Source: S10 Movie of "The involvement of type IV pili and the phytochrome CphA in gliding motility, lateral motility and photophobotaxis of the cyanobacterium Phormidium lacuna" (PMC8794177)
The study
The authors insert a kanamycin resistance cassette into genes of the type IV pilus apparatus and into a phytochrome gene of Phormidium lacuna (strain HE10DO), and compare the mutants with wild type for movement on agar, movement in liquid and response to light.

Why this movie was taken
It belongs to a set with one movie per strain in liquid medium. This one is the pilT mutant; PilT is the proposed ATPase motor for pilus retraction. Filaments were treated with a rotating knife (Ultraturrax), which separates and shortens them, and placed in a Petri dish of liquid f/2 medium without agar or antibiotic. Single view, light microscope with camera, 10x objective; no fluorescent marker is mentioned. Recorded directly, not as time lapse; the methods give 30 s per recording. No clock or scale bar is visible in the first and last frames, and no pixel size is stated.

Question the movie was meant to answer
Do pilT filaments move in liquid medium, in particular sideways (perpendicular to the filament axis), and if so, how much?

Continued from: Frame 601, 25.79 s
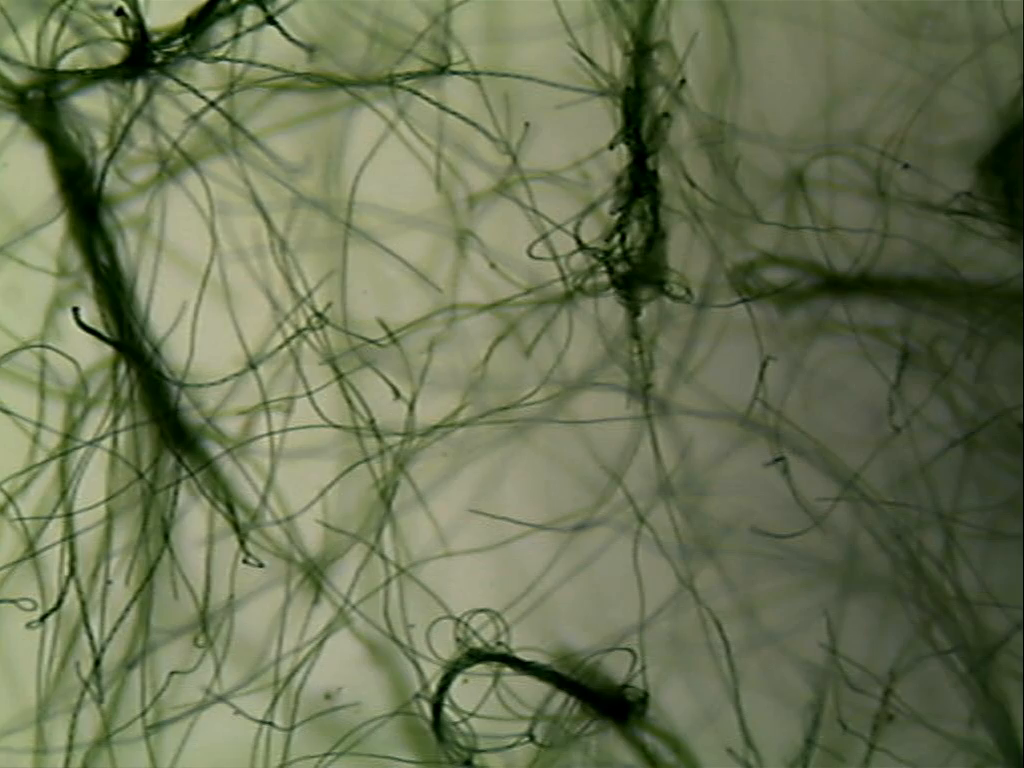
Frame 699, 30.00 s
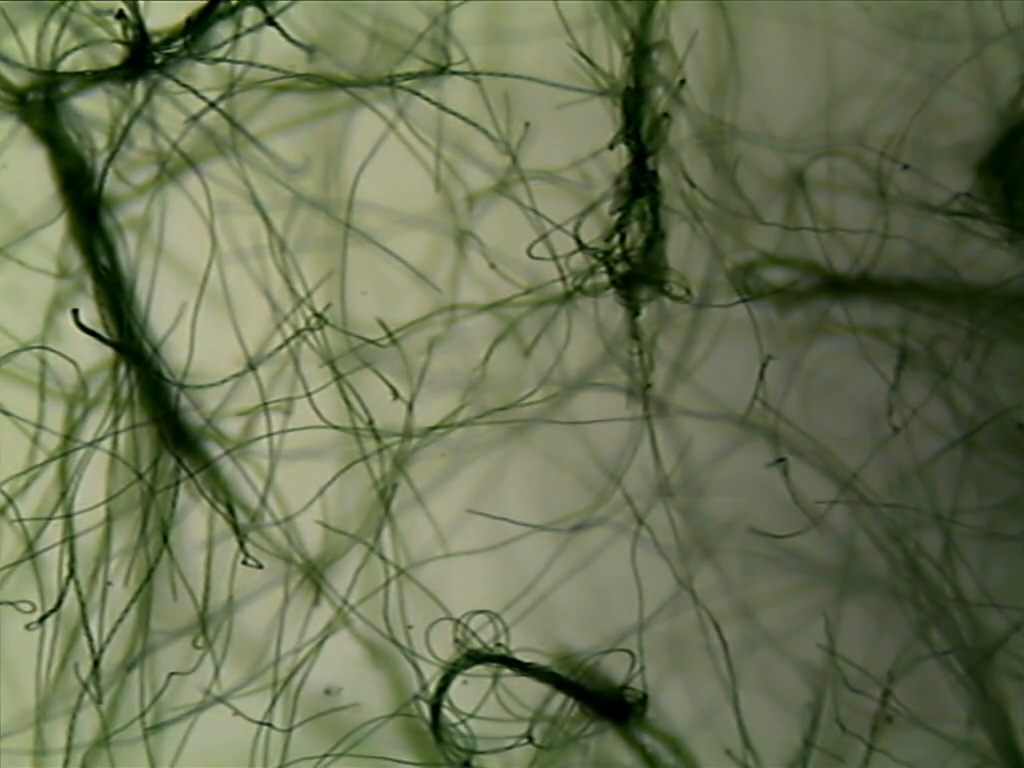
Most *pilT* filaments end the recording nearly where they were, but the S-shaped filament beside the cable swings sideways again, by about two thirds of a width in the last 4 s. Its total displacement reaches two to three filament widths in 30 s, still pivoting about the end nearest the cable. The hooked strand, the long arcs and the end coils move by less than about half a width in this interval, and the hanging filament stays at its new position. Sideways movement is therefore present but rare and slow, and no filament clearly travels along its own length.

This fits the idea that pili need PilT to turn attachment into a pull between neighbours, with the remaining motion probably passive. The late renewed swing of one filament keeps a residual active force possible. The genetics adds a caution: in many cyanobacteria *pilT* lies beside *pilB* and *pilC*, so a cassette here could also disturb a neighbouring pilus gene; restoring *pilT* would test that. Wild type filmed the same way remains the key comparison.

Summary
*Phormidium lacuna* filaments move as whole chains of cells. In the usual model, type IV pili extend and attach, and PilT-powered retraction then pulls the filament along. In these *pilT* mutants, the network kept almost the same architecture from 0 to 30 s: thick cables, most long arcs and end loops held their places, with typical local shifts of about a third of a filament width. No filament showed sustained gliding along its axis.

A few filaments did move sideways against their neighbours. An out-of-focus group beside the thick cable shifted abruptly from about 6.2 s, slowed within 2 to 3 s and largely stopped. A focused S-shaped filament next to the cable swung by two to three widths over 30 s, in steps, pivoting about one end; it moved most at about 8–12 s and again after 25 s, with a small backward slip near 22–23 s. A thin filament hanging from a star-shaped junction shifted by one to two widths, mainly at about 9–16 s. Shifts that start suddenly, slow down and pivot on a held end look more like released bending or weak flow than steady motor-driven travel, but an active pull cannot be excluded. Adhesion or entanglement probably holds the rest.

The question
Largely answered for this field. *pilT* filaments show little sideways movement in liquid: most stay within about half a filament width over 30 s, and the few that move cover one to three widths. Distances in micrometres cannot be given without a scale. In the wild-type movie of the same set, many free ends slide and sweep past each other within one recording and the local pattern is soon rearranged, so the *pilT* mesh is much quieter, about as quiet as the *pilQ* movie. That supports reduced motility but does not isolate the motor. The wild-type field is less cable-like and its filaments appear larger in the image. The *pilB* movie shows large displacements, partly shared across the field, so displacement in liquid alone does not prove pilus action. Flow, entanglement and filament condition still need to be controlled.

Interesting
1. The few moving filaments start at different times and in different places, while their sharp neighbours barely move. Sticking contacts may have released stored bending, or flow may have moved loosely held stretches. The displacements are certain; their cause is not. In *Phormidium* on agar, speed also declines after each reversal (PMC4284469), so a slowing movement is not by itself proof of a passive one. Filming killed filaments with tracer beads at several focal depths would separate flow and recoil from active pulling.

2. Closed loops sit on rope-like stems and persist throughout, suggesting filaments folded back and wound around themselves. In another gliding cyanobacterium, long filaments buckle and twist into such structures when their ends move independently (PMC12286601); here growth or the knife treatment could also have made them. The shape is clear; stored twist is a guess. Cutting a stem with a laser should make it unwind if torsion is stored, and comparing cultures before and after knife treatment would show when loops form.

3. Filaments remain in thick cables despite treatment meant to separate them. Unretracted pili or slime could glue them: a *Synechocystis* *pilT1* mutant carries excess pili and aggregates more than wild type (PMC6755745). Incomplete dispersal is equally possible, and confidence is low. Compare cable thickness with wild type and a pilin-deficient mutant after equal shearing, and image surface pili by electron microscopy.

